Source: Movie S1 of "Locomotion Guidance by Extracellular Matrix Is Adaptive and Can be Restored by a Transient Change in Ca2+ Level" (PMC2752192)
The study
The authors plate goldfish (Carassius auratus) scale keratocytes, fast-crawling cells in primary culture, on cover glass printed with fibronectin trails. They film how the cells move relative to the trails and test what a sudden rise in intracellular calcium does to this. Calcium is raised by uncaging: cells are loaded with a caged calcium compound (NP-EGTA AM), and a UV flash releases the calcium.

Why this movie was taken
It is the low-magnification, whole-population view of the basic experiment. Phase contrast, single panel; red lines mark the fibronectin trails (10 µm wide, 30 or 40 µm apart by the methods). Calcium itself is not shown. The printed clock is min:sec, from -30:00 to 29:30, with uncaging at 0:00; the figure legend indicates that -30:00 is right after plating. (The movie caption calls the clock time after plating, which does not fit the negative values.) One picture every 30 s. Scale bar 100 µm.

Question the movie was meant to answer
Where are the cells and how do they move relative to the fibronectin trails over time, and does anything change after calcium uncaging?

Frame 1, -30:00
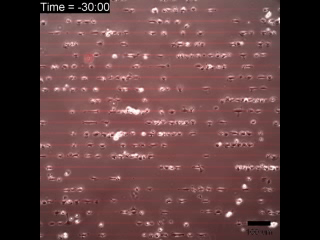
These goldfish keratocytes are epidermal cells that crawl quickly on flat surfaces. In keratocytes generally, actin polymerization pushes a broad lamellipodium forward, integrins grip the substrate, and myosin II contraction with adhesion release brings up the rear. Here the fibronectin trails offer integrin ligand in strips about as wide as a cell body, separated by glass that should be less adhesive. Calcium can act on several parts of this machinery, including myosin contractility, calpain-dependent adhesion turnover and actin remodelling. A sudden release from the cage therefore tests whether calcium changes how tightly cells follow the ligand.

At -30:00, well before uncaging, the cells already sit overwhelmingly on the trails, often in single-file rows, with the gaps almost empty. Many are stretched along their trail into narrow spindles instead of the wide fan typical of free keratocytes, so adhesion and spreading are probably confined to the fibronectin. Others are compact, and a few very phase-bright round cells and clumps are probably poorly spread or still aggregated. The few cells between trails show that confinement is not absolute. So much alignment suggests that attachment and sorting were well under way before filming, although one frame cannot show whether cells are crawling along the trails.

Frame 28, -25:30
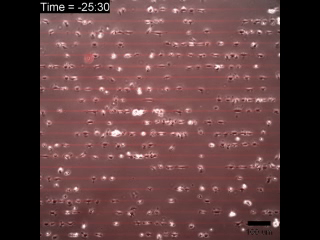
The keratocytes are crawling, and well before uncaging they mostly use the fibronectin trails as tracks. Crowded single-file rows loosen as cells redistribute along their trails over tens of micrometres, while most cells stay on the ligand. Probably, protrusion keeps finding adhesive support along the trail but little across the gap, and neighbours may block or turn one another.

The confinement leaks. From one thinning row, a rounded, phase-bright cell appears to move into the gap on one side and ends close to the adjacent trail, while another enters the gap on the opposite side. Dense rows may push cells off, but weakly attached cells could also simply cross. On one trail, closely apposed cells lengthen and then shorten, consistent with front advance followed by rear retraction, though separation of neighbours could look similar. The large bright clumps mostly stay put, so they contribute little to this traffic. Since calcium has not been uncaged, occasional trail-leaving belongs to the baseline.

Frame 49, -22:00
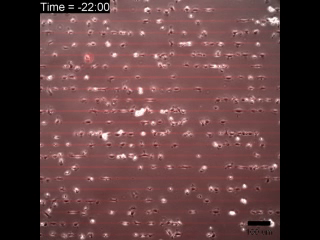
Before any calcium release, the keratocytes keep crawling along the fibronectin, but the gaps are a leaky barrier rather than an impassable one. Most cells still hold to their trails while the crowded rows reshuffle. In the middle of the field, cells from two neighbouring crowded rows spill into the gap between them, and most are back on a trail by -22:00. Higher up, cells briefly bridge another gap before gathering mainly on one trail. Contact pushing could drive these excursions, or a lamellipodium could reach fibronectin on the far side and pull the body across. Crowding is not essential: a bright, compact cell beside one trail crosses the gap to the next within about three minutes. It moves at roughly 18 µm/min, faster than most cells in this field travel (median net speed about 7 to 8 µm/min), so the gap can support brisk movement even without printed ligand.

One large bright clump that had stayed put until now splits into two masses that separate along their trail. Its cells were probably alive and still spreading, with traction along the trail overcoming their mutual adhesion.

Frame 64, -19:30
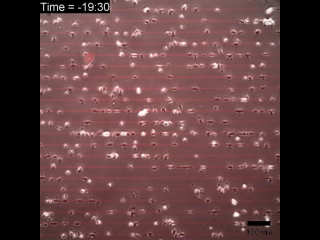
Well before calcium uncaging, the keratocytes keep exchanging places along and between the fibronectin trails, and most still end up on ligand. In the upper middle of the field, a few cells leave a crowded group, lengthen obliquely across the gap and join the neighbouring trail within about a minute and a half. That stretched, slanting posture favours the reach-and-pull explanation: a front probably finds fibronectin on the far side while the rear still holds, then the rear lets go. Contact from crowded neighbours could still start the excursion.

Recapture is also visible. The cells that had spilled between two central trails mostly settle back into rows, and a bright clump hanging off the edge of its trail is drawn onto it, as if adhesions on the ligand out-pull those on the gap. Traffic also jams: farther left, a loose row bunches and pushes cells into the gap below.

Escape is outpacing recapture across the population, though. The share of cell area within 13 µm of a trail's midline falls from about 82% near -23:00 to 75% at -19:30, without any calcium release. Ligand preference thus biases an exchange that is itself becoming leakier.

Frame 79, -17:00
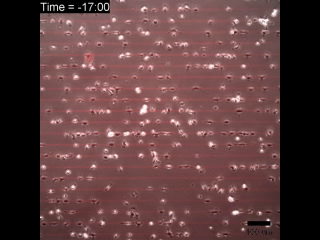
The keratocytes continue to spill and regroup under baseline calcium, and the spills again start in crowded places. Left of centre, a tight group loosens and two of its cells move into the gap above. In the middle of the field, another small group stretches obliquely below its trail from about -18:30, and by -17:00 it forms a string nearly spanning the gap. Cells in such a string may reach new ligand while neighbours hold the rear, so contact pushing and reach-and-pull could act together.

Two large bright clumps pivot, probably because their cells pull in competing directions. The upper one first flattens along its trail by -18:30, then swings steeply upright by -17:00 with little travel. The lower one slides roughly 20 µm along its trail, tilts upright until -17:30, then compacts back onto the ligand.

Not every cell joins the traffic. Several isolated, spindle-shaped cells stay at the same spots on their trails. Protrusion at both ends may be balanced, leaving them unpolarized. Some compact cells in the gaps also stay still, so leaving fibronectin does not guarantee prompt recapture. Most cells nonetheless remain on the trails.

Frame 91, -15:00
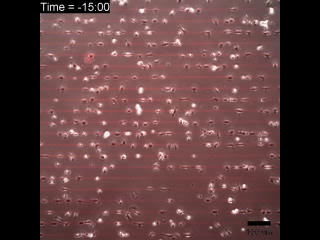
The keratocytes are resolving their spills mostly by returning to fibronectin while new ones begin, so the baseline exchange continues. The string nearly spanning the gap in mid-field breaks up by -16:30: its upper part gathers into a compact clump on the upper trail, while separate cells appear at the lower one. Probably both ends had gripped ligand, and contraction pulled the cells apart once their contacts gave way. Left of centre, the two cells in the gap rejoin their row within about a minute.

Nearby, a cell reaches crosswise below its trail, then shortens back onto it by -15:00, suggesting that protrusions can explore the gap without committing the body. By contrast, a small cell beside a large bright clump leaves it and crosses to the next trail over about two minutes, so such clumps can supply traffic after all. A fresh spill opens at lower right, where a row bunches and cells extend into the gap below.

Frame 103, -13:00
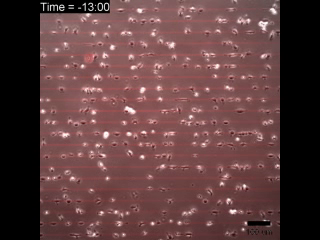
The keratocytes keep redistributing under baseline calcium, and fibronectin can draw a clump out into a row. In mid-field, a bright clump held together until about -14:00, then opened within a minute into separate cells along its trail, with one compact cell left in the gap above. Adhesion and traction on ligand probably overcame cell-cell attachment, though contact-induced repulsion could also separate them. The large clump to its upper left instead swung from upright toward its trail while staying intact, consistent with competing pulls whose balance changes.

Below mid-field, another crowded group stretched obliquely off its trail. By -13:00 its members had mostly settled on two trails, while a cell ahead of them crossed to a third in about two minutes. Left of centre, a cell in the gap joined its row, making a tight bunch. The lower-right spill remains unresolved as an oblique chain across the gap. Exchange is therefore local and unsynchronized, with most cells still on ligand.

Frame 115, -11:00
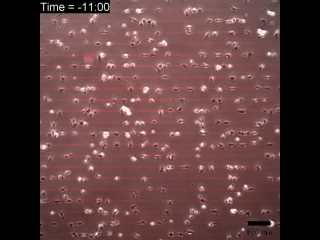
The keratocytes keep trading places before uncaging, and excursions now link several trails. In the upper middle, two crowded groups on one trail break up: a cell stretches away from a bright clump by -12:30, and by -11:00 several cells lie in the gap above and one below. Contact pushing or contact-triggered repolarization could start this dispersal.

Fibronectin still recaptures strays. Two bright, compact cells beside different trails are back on ligand by -12:00, and a cell below a crowded group crosses to the next trail, then lengthens along it, as if adhesion there reorients its spreading. Another cell from that group keeps a dark, slender body slanted into the gap without crossing.

The lower-right spill has not resolved. It now forms a broken oblique chain across several trails, while another string forms right of centre. Such chains could be cells following one another or coincidental neighbouring spills. Since most cells remain on trails, confinement persists but is dynamic.

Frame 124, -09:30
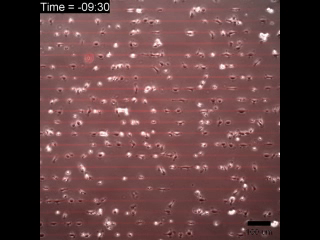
Before uncaging, the keratocytes keep showing that fibronectin gathers strays while crowded rows shed new ones. The upper-middle spill has largely resolved: the cells in the gaps have rejoined neighbouring trails, and one trail now carries a lengthened row. Left of centre, a large bright clump hanging below its trail flattens along the ligand into a wedge by -10:00, then draws its lower tip up by -09:30. The bigger clump above it also spreads along its trail. Cells touching fibronectin are probably pulling attached, poorly anchored partners with them, though the clumps could simply be spreading.

Escapes continue. A crowded row farther left bends upward and its end cell leads into the gap, while a bright cell drops from a cluster on the trail above. Another pair, lower down, stretches obliquely across a whole gap within about a minute. Since such crossings start in separate places and run both ways, local contacts probably drive them rather than any common directional cue.

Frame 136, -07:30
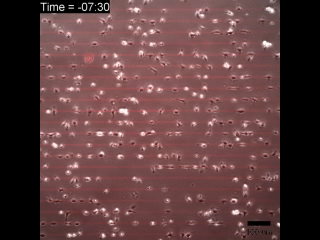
Under baseline calcium, the keratocytes sort back onto fibronectin at several sites while other rows come apart. In the upper middle, a bright clump opens by -09:00 into a string across the gaps, whose cells mostly settle on trails by -07:30. Below mid-field, an obliquely stretched group swings into line with slender neighbours, forming a long single file. Ligand probably both recaptures these cells and orients their spreading. It can also pull in whole aggregates: the large clump in the upper right moves from a gap onto the trail below within about two minutes, so such clumps do not always stay put.

The opposite occurs left of the upper middle, where two neat rows bunch by -08:00 into a column crossing several trails. Blocked or colliding cells probably turn sideways there. Lower left, a compact cell stays stranded in its gap beside active neighbours, perhaps because it is poorly spread and cannot reach ligand. Most cells remain on trails.

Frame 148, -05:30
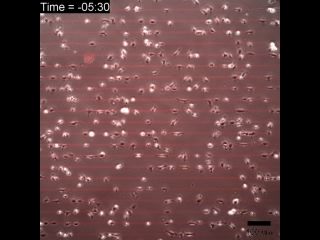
Still before uncaging, the keratocytes keep trading stray positions for trail positions, and one body shows how abruptly spreading can be lost. Left of centre, a bright body elongated along its trail until -06:30 is round by -06:00 and stays so. Contraction with adhesion release probably rounded it, though two attached cells compacting could look the same. Because calcium has not been uncaged, such rounding belongs to the baseline.

Just below, a bright, compact cell leaves its trail and reaches the next in about two minutes, so crossing a gap does not require a stretched shape. Beside the large bright clump, cells that lay partly crosswise line up into a thin single file, and the column left of the upper middle largely sorts back into rows.

Elsewhere order is lost: a row at the far left scatters into the gap above the next trail, while lower left, neighbours stretch obliquely out to the stranded cell, perhaps giving it a link to ligand.

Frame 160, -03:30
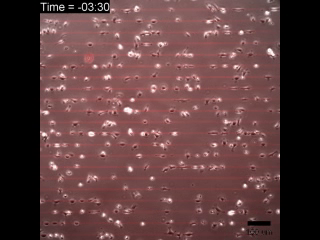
Baseline exchange continues just before uncaging, and the keratocytes show how a crowded row can feed the next trail. Left of the upper middle, a row and a cell below it form a slanting chain into the gap by -05:00. By -04:00 most of its cells pull together on the upper trail while one is left in the gap, and by -03:30 a cell sits on the lower trail. Contraction probably broke the cell-cell contact, letting fibronectin capture each part.

Below mid-field, two loose groups and strays beside them join into one long single file, so ligand can order cells as readily as crowding scatters them. At far lower left, another slanting chain gathers back to its trail but strands its end cell, while a new chain crosses a gap nearer the bottom.

The body that rounded by -06:00 is slightly elongated along its trail again, suggesting that its rounding was partly reversible. Confinement has no sudden change, but it is near its loosest so far: about 72% of cell area now lies close to a trail, against 84% at -30:00, so escape has been slightly outrunning recapture.

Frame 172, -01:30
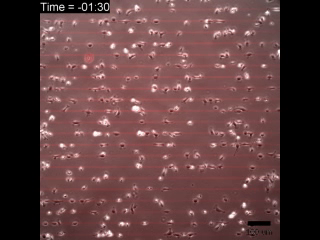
Just before uncaging, the keratocytes still gain and lose trail positions locally, so the baseline remains mobile but mostly confined. Left of centre, a bright group lying along its trail arches upright by -03:00, stretches obliquely into the gap by -02:30, then compacts on its own trail by -02:00. Contraction probably pulled the group back when its protruding cells failed to secure enough adhesion beyond the ligand.

On the next trail, the body that had re-elongated rounds again by -02:30, before a neighbour meets it at -02:00. This supports reversible rounding without uncaged calcium. A bright clump farther along the same trail descends from its edge and joins a neighbour on it, probably drawn by stronger adhesion there.

Below mid-field, the long single file breaks up: one end bends across the gap toward a bright cell on the next trail. Alignment is therefore temporary, while preference for fibronectin persists across the population.

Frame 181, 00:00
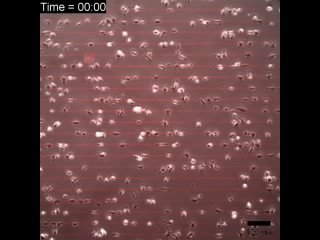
The keratocytes reach the moment of uncaging still exchanging places, with most on fibronectin and no abrupt population-wide change. The baseline has drifted, however: about 73% of cell area now lies close to a trail, against 84% at -30:00, while median net speed has risen from about 7 to 11 µm/min. The clock reads 00:00, so any calcium response must be sought in later frames, against this faster and leakier baseline.

Below mid-field, a bright, compact cell or clump leaves its trail, crosses the gap above in about a minute and a half and joins a cell lengthened along the next trail. The neighbouring string that bent downward mostly draws back onto its own trail, leaving a cell on the one below. In the upper right, an oblique column persists until -00:30, then its cells settle on trails, suggesting that contraction can resolve such bridges quickly.

At the far left, rows bunch from -01:00 and spill several cells into the gap below. At far right, a splayed group compacts into a bright cluster by -00:30; since this precedes uncaging, contraction or cell-cell cohesion, not released calcium, must explain it.

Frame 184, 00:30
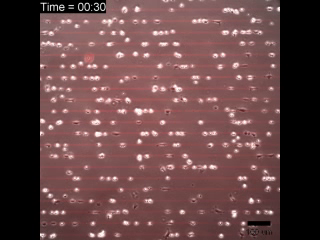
Within 30 s of uncaging, keratocytes across the whole field contract together into compact, phase-bright bodies, unlike the scattered, unsynchronized rounding of the baseline. About 86% of bodies now have a bright centre, against 60% at 00:00. Slanting and crosswise cells, such as those in the upper middle, are drawn squarely onto fibronectin, and the far-right cluster is mostly drawn into a row. The raised calcium probably activates myosin II while collapsing lamellipodia and weakening adhesions, perhaps through actin severing or calpain. If adhesions on ligand outlast those on the gap, contraction would pull each body toward its trail. The rounding is nearly simultaneous, but the recapture has only begun: cell area close to a trail rises from 73% to 77%.

Not every cell has responded yet. Several dark, slender cells that were static on their trails hardly change, perhaps because they took up little caged calcium, are less contractile or respond more slowly. Some cells in the gaps stay there, possibly lacking a hold on ligand. The shared timing implicates the flash, but this movie alone cannot separate calcium from UV effects.

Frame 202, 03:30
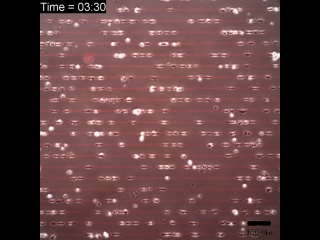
The keratocytes recover from the contraction by respreading almost exclusively along fibronectin. Most stay compact until about 01:30, then lengthen in near unison, and by 03:00 most are spindles in single file. They move little, with a median net speed of only about 3 µm/min, and many extend to both sides, so spreading probably resumes before a front-rear polarity is re-established. Calcium has perhaps fallen back by now, letting actin protrusion and integrin adhesion rebuild where ligand is available.

Cells left in the gaps support this: several stay round and phase-bright while trail neighbours spread, although one reaches the adjacent trail by 03:30. The slanting chains of the baseline are largely gone, and cell area close to a trail rises from 77% at 00:30 to 85% by 03:00, well above the 73% just before uncaging. Lost motility alone would freeze cells where they were, so contraction toward ligand followed by respreading on it probably produces the tightening, and slow crawling then preserves it.

Some of the dark cells that had barely changed at 00:30 respond late: a slender one right of centre shortens and brightens by 01:00, then re-elongates, and oblique dark cells near the bottom align with trails.

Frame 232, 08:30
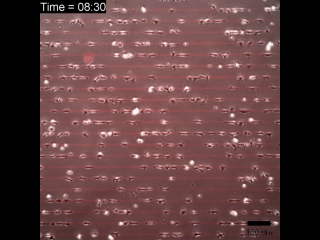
The keratocytes move from spreading along fibronectin to probing sideways again, so the tight post-flash alignment is beginning to relax. Until about 05:00 most remain smooth spindles in single file. From 06:00 their outlines turn irregular, and by 08:30 many rows, such as those right of the upper middle, zigzag with tilted cells and short crosswise extensions. Lamellipodial activity and front-rear polarity are probably returning, perhaps as calcium and contractility normalize. Yet most bodies stay on their trails with little net travel, which supports incomplete recovery of motility as part of the clearer confinement.

Recapture continues: two bright, compact cells, one in the gap left of the upper middle and one hanging below a trail right of centre, join trails by 05:00. Many round gap cells stay stranded, probably unable to grip. Escape is also resuming: at right, a row cell rounds by 07:30 and reaches its trail's edge by 08:30, while the large clump at far right crosses most of the gap above, faster after 06:30.

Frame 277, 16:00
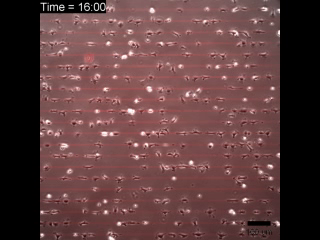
The keratocytes are regaining protrusion faster than locomotion: the post-flash rows break into separate, shorter cells, many with pointed or forked outlines, suggesting protrusions again compete and neighbours part. A minority now travels. In the upper right, a bright cell leaves the end of its row and, from 11:00, travels along its trail at roughly 15 µm/min. Yet the median net speed is still only about 3 µm/min, and fewer than one tracked body in five exceeds 8 µm/min, against about three in five before uncaging. Actin-driven protrusion has probably returned widely, while front-rear polarity or release at the rear lags.

Baseline-like spills return all the same. Right of centre, two bright cells meet on one trail by 12:00, stack crosswise by 13:30 and lie largely in the gap below by 16:00, supporting contact as a trigger. A bunched row at lower right also slants off its trail. About 80% of cell area is still close to a trail, so loosening is partial.

Recapture and crossing continue: the large clump at upper right reaches the next trail by 12:00, then moves along it. Gap cells differ in their recovery: one right of centre flattens and reaches toward ligand, while several elsewhere stay round and still.

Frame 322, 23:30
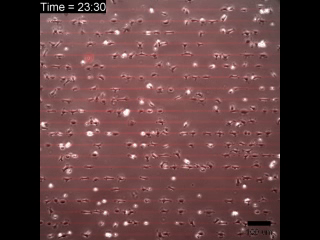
The keratocytes again show trail crawling, collisions, crossings and recapture, but at a slower tempo than the baseline: the median net speed remains near 3 µm/min, about a third of its pre-flash value. Left of centre, a row lengthens along its trail by 19:30, bunches crosswise by 21:00 and ends as a knot spilling above the ligand, so returning motility again produces jams. On the trail below, a bright cell stretches obliquely, spans the gap by about 21:00 and lies beside a clump on the next trail by 23:30, as reach-and-pull predicts. The large clump at upper right travels along its trail until about 19:30, then crosses to the one below, so aggregates also regain traction.

Near the lower left edge, a round gap cell, still until about 21:00, moves past a trail into the next gap by 23:30. Touching ligand thus does not guarantee capture. Other round gap cells remain immobile.

The flash-linked tightening is transient: cell area close to a trail is down to 76%, from 86% at 06:00. Because it fades while most cells still move slowly, sideways probing and reshaping over the trail edge probably loosen confinement as much as travel does.

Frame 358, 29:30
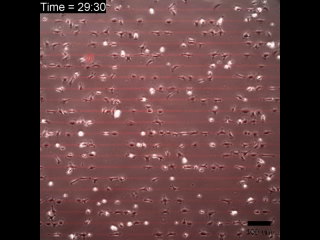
By 29:30 the keratocytes jam, part and cross gaps in the same ways as before uncaging, but recovery is uneven. Trail confinement is back to its pre-flash level, with about 74% of cell area close to a trail, whereas the median net speed is still only about 3 µm/min, against 11 just before the flash. Left of centre, the knot loosens and sends a bright cell up to the next trail by 26:30. Its remaining cells lengthen along ligand, bunch again by 28:30 and line up by 29:30. Contraction and spreading against neighbours probably alternate there.

Farther up, two bright cells meet by 26:30, then part, one into the gap above their trail and the other toward the trail below. Contact repulsion could explain this.

Right of centre, a compact cell travels along its trail at roughly 18 µm/min, while the large clump left of centre covers about 40 µm. Such cells are a minority: only about one tracked body in five moves that freely. Several round gap cells remain immobile.

Across the movie, uncaging produced synchronous contraction, temporarily tighter alignment on fibronectin and a lasting slowdown. Calcium probably shifted the contractility-adhesion balance, but without a flash-only control, UV effects remain possible.

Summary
Keratocytes crawl by actin protrusion, integrin grip and myosin-driven retraction; fibronectin biases this cycle by providing the better grip. At -30:00 nearly all cells sit on trails in single file, with 84% of cell area within 13 µm of a trail's midline (half would be expected by chance). As they crawl, crowded rows jam and spill, cells stretch across gaps, and ligand recaptures many of them. Confinement loosens gradually to 73% by 00:00, while median net speed rises from about 7 to 11 µm/min.

Within 30 s of uncaging, most cells contract into compact, phase-bright bodies. Calcium probably activates myosin and weakens adhesions, while surviving adhesions on ligand pull cells back. From about 01:30 to 03:00 they respread along fibronectin in near unison, and 85% of cell area then lies near trails. Lateral probing returns from 06:00, and a minority travels rapidly from about 11:00. By 29:30 jams and crossings have resumed and confinement is back at its pre-flash level (74%), but median net speed is still only about 3 µm/min.

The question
The movie clearly answers where the cells are: mostly on fibronectin trails throughout, moving along them but also crossing gaps in both directions, with confinement growing leakier before the flash. It also clearly shows a change at uncaging: between 00:00 and 00:30 cells round up together, and by 03:00 they form single-file spindles on the trails. This tightening peaks at about 86% near 05:00 to 06:00 and has gone by 29:30. The slowdown has not: about one tracked body in five exceeds 8 µm/min at the end, against three in five before the flash.

The cause is answered only partly. Calcium is not shown and this movie has no flash-only control. In the study's mock-photolysis movie one cell on a plain substrate keeps its fan shape and course for over four minutes, which argues against light alone, but that is a single cell. Lost motility cannot by itself move cells onto trails, though it may help keep them there. Occupancy was measured by cell area, not by counting individual cells.

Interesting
1. Confinement loosens before the flash (84% to 73% in 30 min) and again after it (86% to 74% in about 24 min), although cells then move far more slowly. Growing speed is therefore probably not the main cause; sideways probing, collisions or matrix deposited in the gaps could be. I am sure of the trend, unsure of the cause. Test: stain gaps for fibronectin, plate fresh cells on used patterns, and vary density.

2. Spills often start where cells bunch, as at 12:00 to 16:00 right of centre, so contact may repolarize cells sideways. Confidence is moderate, because some single cells cross alone. Test: compare departure rates after collisions with those of isolated cells.

3. Shape and speed do not recover together: at 29:30 many cells are darker, flatter and more angular or forked than before the flash, and most stay slow, while several gap cells stay round. Keratocytes on strongly adhesive surfaces are large and slow, and on weakly adhesive ones small, round and slow (PMC3086868), so calcium or UV may leave trail cells gripping too firmly and gap cells too weakly. Confidence is high for the slowdown, low for the cause, since time in culture could contribute. Test: flash-only and no-flash controls with adhesion, viability and calcium imaging.

